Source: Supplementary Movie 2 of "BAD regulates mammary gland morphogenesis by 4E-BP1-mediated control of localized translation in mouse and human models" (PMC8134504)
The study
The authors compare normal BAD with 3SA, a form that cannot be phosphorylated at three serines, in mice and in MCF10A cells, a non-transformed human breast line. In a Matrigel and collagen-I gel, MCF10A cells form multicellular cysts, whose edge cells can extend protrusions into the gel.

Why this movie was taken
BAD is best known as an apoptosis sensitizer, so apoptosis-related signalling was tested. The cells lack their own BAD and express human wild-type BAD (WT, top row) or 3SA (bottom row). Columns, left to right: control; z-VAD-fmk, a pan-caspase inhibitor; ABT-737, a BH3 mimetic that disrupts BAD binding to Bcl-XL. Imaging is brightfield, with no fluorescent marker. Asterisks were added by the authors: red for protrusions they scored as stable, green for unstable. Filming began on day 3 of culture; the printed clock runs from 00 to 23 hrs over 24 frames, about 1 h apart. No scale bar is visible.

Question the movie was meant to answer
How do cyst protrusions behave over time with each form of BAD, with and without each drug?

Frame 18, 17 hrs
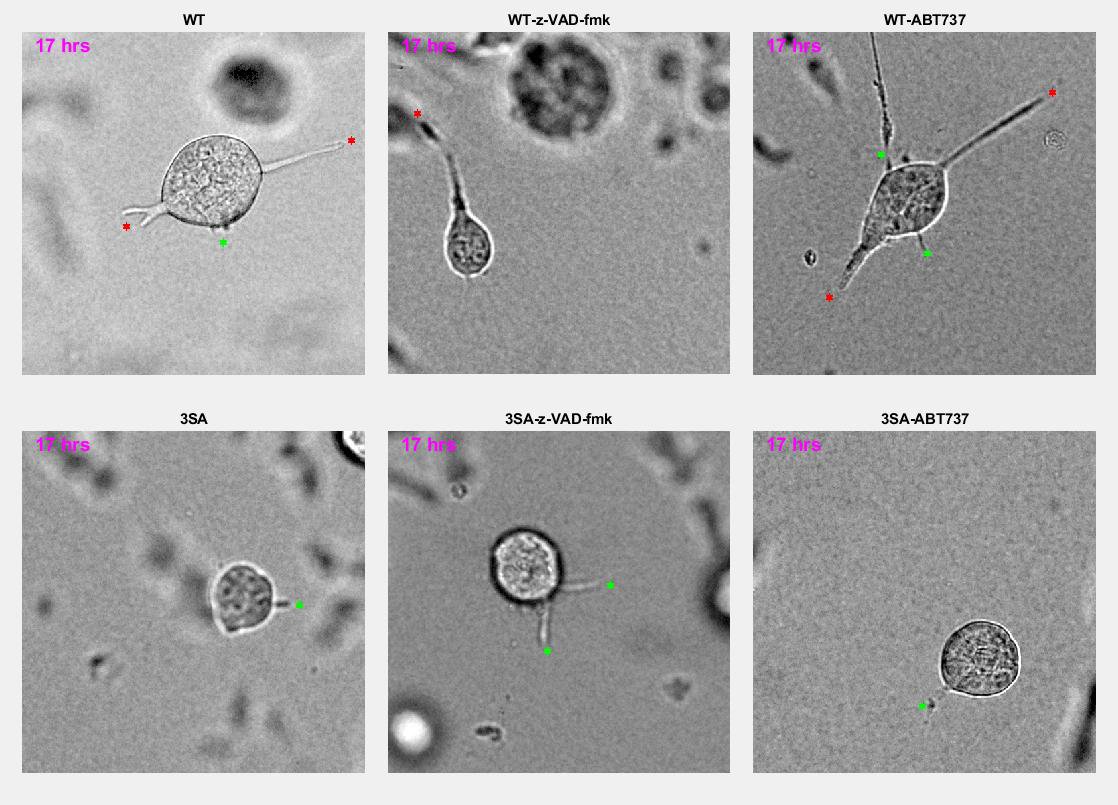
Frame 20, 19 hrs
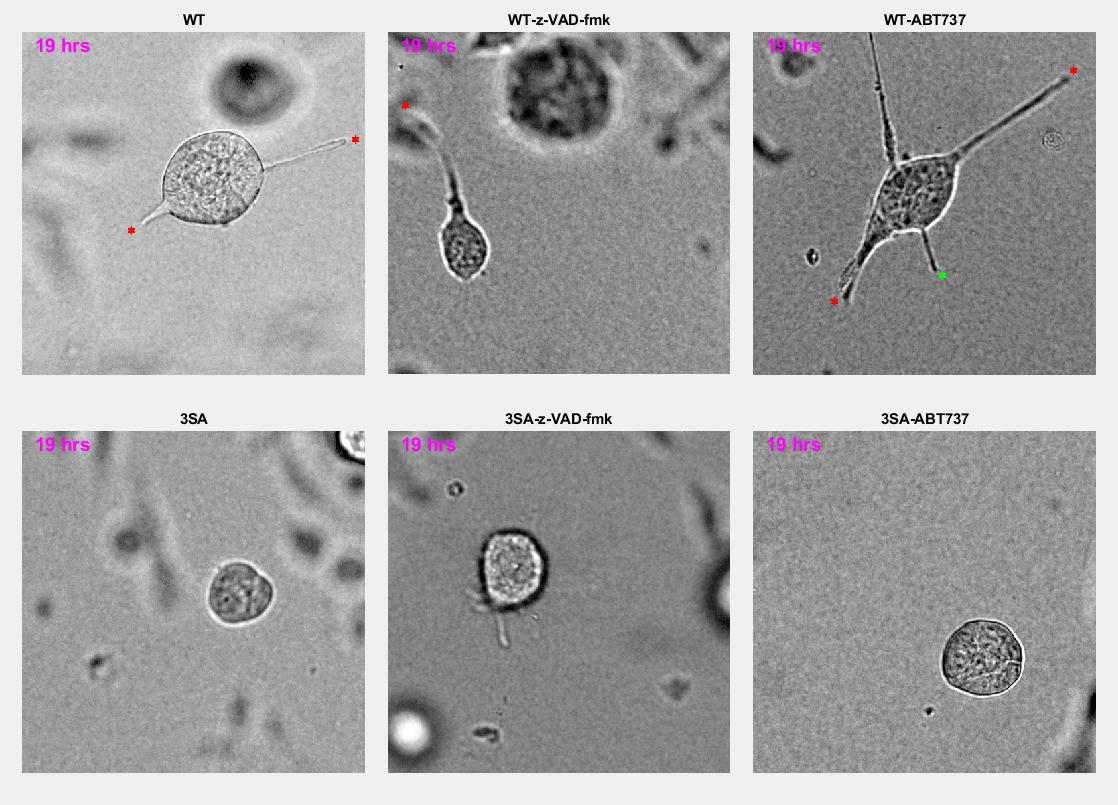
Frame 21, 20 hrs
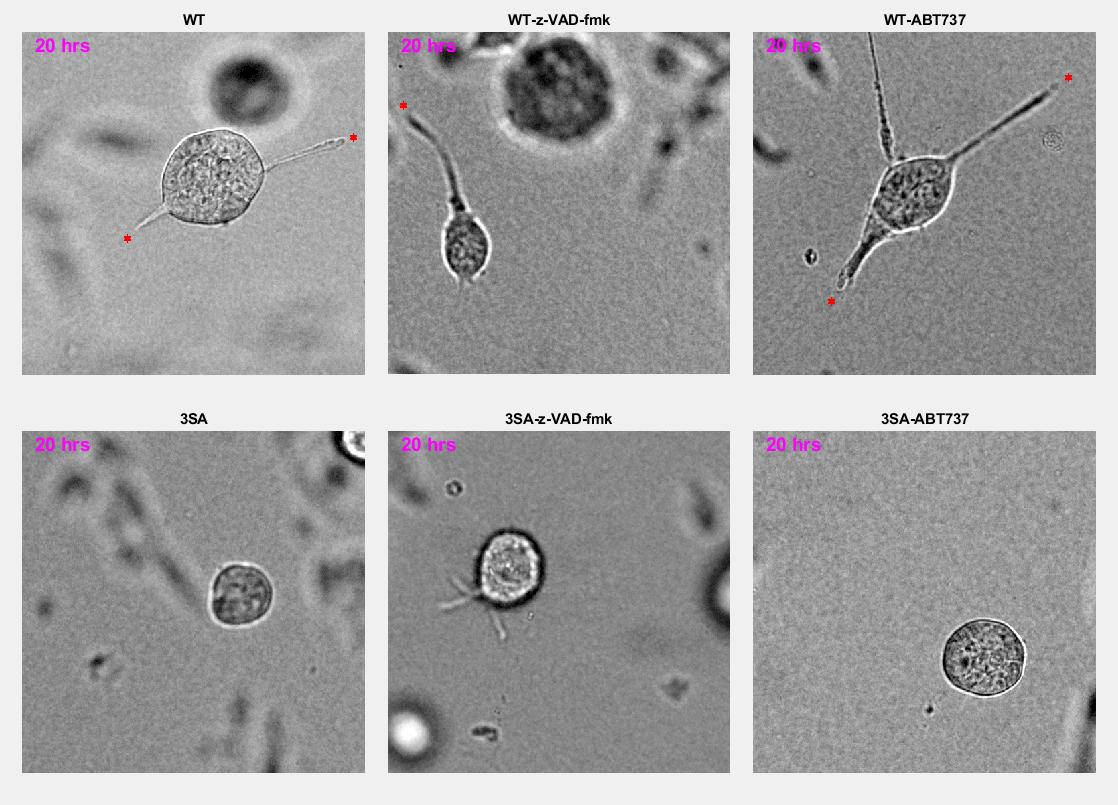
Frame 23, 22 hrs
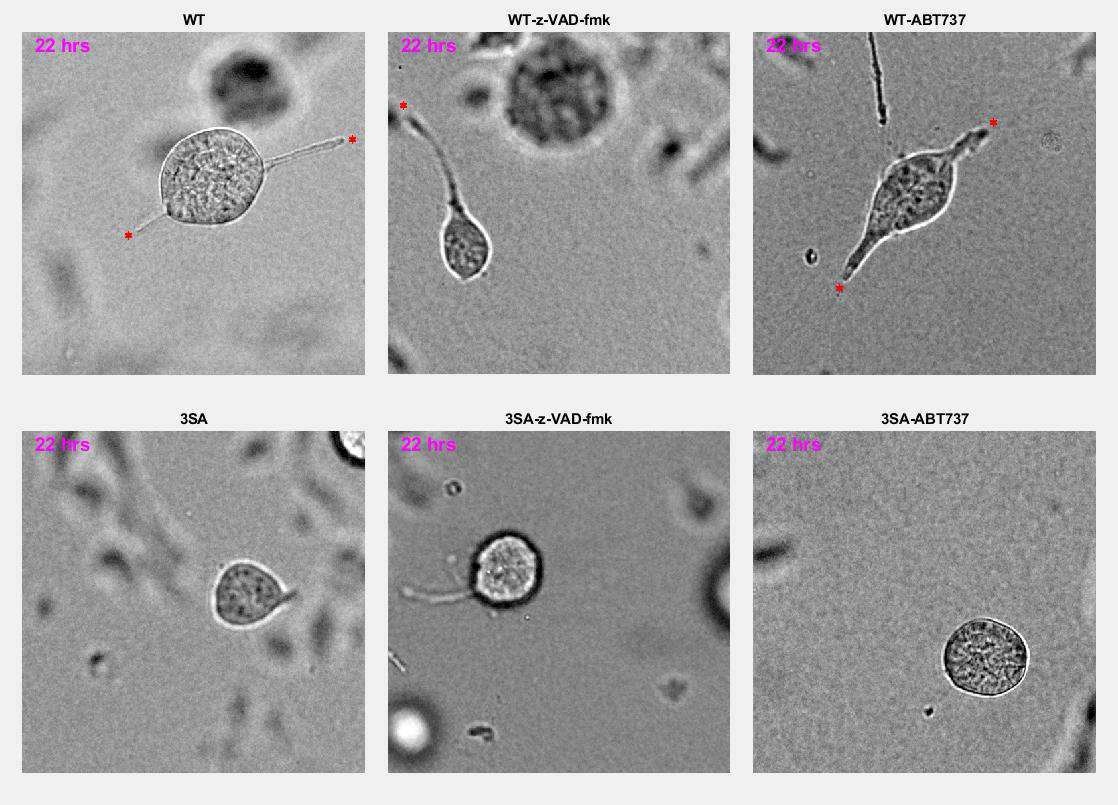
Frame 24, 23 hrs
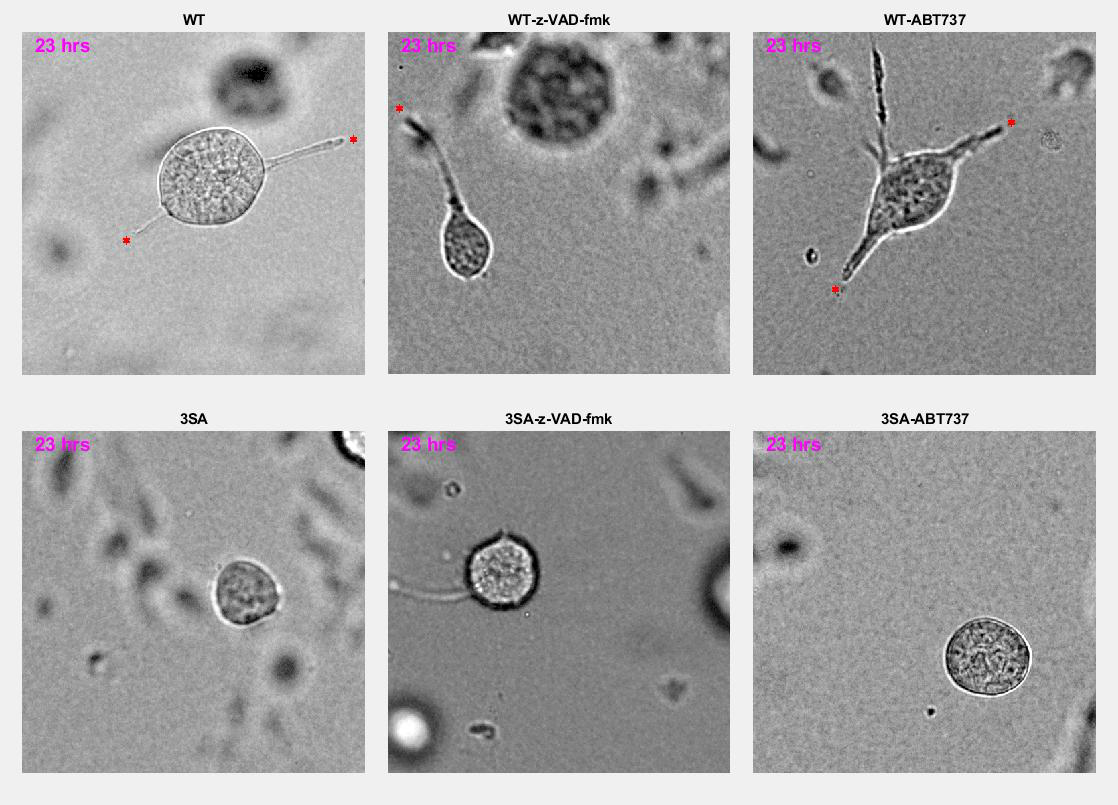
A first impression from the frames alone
The shaft thins behind a swollen tip before 3SA processes vanish and leave a speck, suggesting failure of the shaft rather than of tip grip. Seen: in ABT-737 the process thins and lengthens slightly with a swollen end at 16 hrs, is gone at 17 hrs, and a small speck persists for hours near the old tip. In z-VAD-fmk the side branch thins behind a round tip at 22 hrs and leaves a speck at 23 hrs. Inference: the tip may stay adherent while the shaft loses actin, membrane or material supply and pearls or breaks. That would place the 3SA defect in shaft upkeep, not tip adhesion. Known: migrating cells elsewhere leave retraction fibres and membrane vesicles, so the remnant itself could be ordinary. WT + ABT-737 also left a beaded thread at 04 hrs.

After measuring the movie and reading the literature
Retracting cell arms sometimes leave beads behind
When thin arms of human breast-cell cysts pull back, a small bead stays at the old tip in about 3 of 33 mutant-BAD retractions and also in 1 or 2 of about 17 with normal BAD, so the beads do not show where the mutant's arms fail.

The claim needs tests this movie cannot give: a membrane label on the bead, and the order of actin loss and adhesion loss at minute resolution. The one test that could be run, remnant frequency in WT and 3SA, came out against it.

The picture itself is real. In the 3SA + ABT-737 cyst, the last protrusion has a narrow neck behind a swollen end. Contrast across the neck falls to about a third between 12 and 14 h, then partly recovers by 16 h. At 17 h the shaft is gone, and at 19-23 h a speck sits within about 4 px of the former swollen end, far above empty gel and absent before the process. In 3SA + z-VAD a round tip on a faint shaft at 21 h becomes an isolated bead at 22-23 h. This bead moves several pixels while gel debris moves one or two, which does not suit a firmly held tip.

How common is it? Reviewing every place where the authors' mark vanished or jumped, plus unmarked retractions, I count about 3 clear beads in 33 3SA retractions, from three cysts, and 1 measured plus 1 by-eye bead in about 17 WT retractions. The count is by eye, unblinded and approximate; movie 1's crowded 3SA panel (1-2 candidates in about 12) is kept apart. The WT bead in movie 1 appears when a process marked stable shortens, and the process later regrows. So beads occur with both BAD forms at similar low rates, though numbers are too small to exclude a difference.

Thinning is no better a signature. The full time course was measured in one event. The longest untreated 3SA process in movie 2 is uniform at 12 h and gone by 13 h, and the same ABT cyst's 7 h process left nothing at 9-10 h.

A stationary speck would not report adhesion anyway, since a detached fragment can be trapped in gel (inference). The paper's fixed staining shows both F-actin and paxillin reduced in 3SA protrusions, which does not separate shaft from tip.

Best explanation: ordinary retraction that occasionally strands a swollen distal piece. Swellings on retraction fibres and pearling of membrane tubes are established. Calling these beads migrasomes would go too far; they are unlabelled and look somewhat large. A still-attached thread out of focus remains possible, mainly for z-VAD and movie 3.

The paper reports stability, length and lifetime, and neither text nor Figs 4, 7 and Supp. Fig. 5 mark remnants. What is new is only the setting.

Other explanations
1. 3SA-specific shaft failure with tip grip intact (reader's view), about 5%. For: ABT neck thins before loss; speck stays near the old tip. Against: about 30 of 33 3SA retractions left no clear bead; WT beads; the longest untreated 3SA process was uniform at 12 h (530-820) and gone at 13 h; the z-VAD bead moved; paxillin as well as F-actin is lower in fixed 3SA protrusions. Immobility in gel may be passive trapping (inference).
2. Focus change hides a thread that is still attached, about 13%. For: the movie 3 process fades along its length before its speck, and a faint stub persists in z-VAD. Against: the ABT speck is sharp and isolated for 5 h.
3. Loose particle drifting into view, about 6%. For: loose specks are common in these gels. Against: sites empty beforehand and matching old tips.
4. Apoptotic fragment, about 1%. Against: occurs under z-VAD, cysts stay intact.

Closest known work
Nearest: PMC9950420 (opened in passages). Same: local swellings on thin membrane tethers, grow to microns, tension pearling. Differs: marked retraction fibres of NRK cells and pulled tubes, not protrusions of cysts in gel.
PMC11473597 (opened in passages): migrasomes 0.5-3 um at fibre tips or junctions are left behind; broken fibres give retractosomes of 50-250 nm. Same: bead at a tip left behind. Differs: rear of migrating cells.
PMC11081009 (opened in passages): retraction fibres also come from retracted protrusions. Differs: commentary.
PMC10585809 (abstract only): macrophage filopodial tips shed vesicles. Differs: cell and scale.
PMC9563482 (opened in passages): MCF10A acinar protrusions on stiff matrix; passages seen do not mention remnants.
Left as new: only the setting, unlabelled beads after retraction of MCF10A cyst protrusions.

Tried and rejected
Misplaced z-VAD profile, replaced by a check. Blob scores contaminated by cyst halos and asterisks, replaced by the empty-gel null. Drift templates in blank border, replaced by a check. Automatic bead score over all mark losses: growing tips score like beads, so only its montage was used, by eye and unblinded. My first tally (4 of 22, 1 of 5) was incomplete and is withdrawn. WT+ABT thread: tiny bright specks at 3-5 h, by eye only.

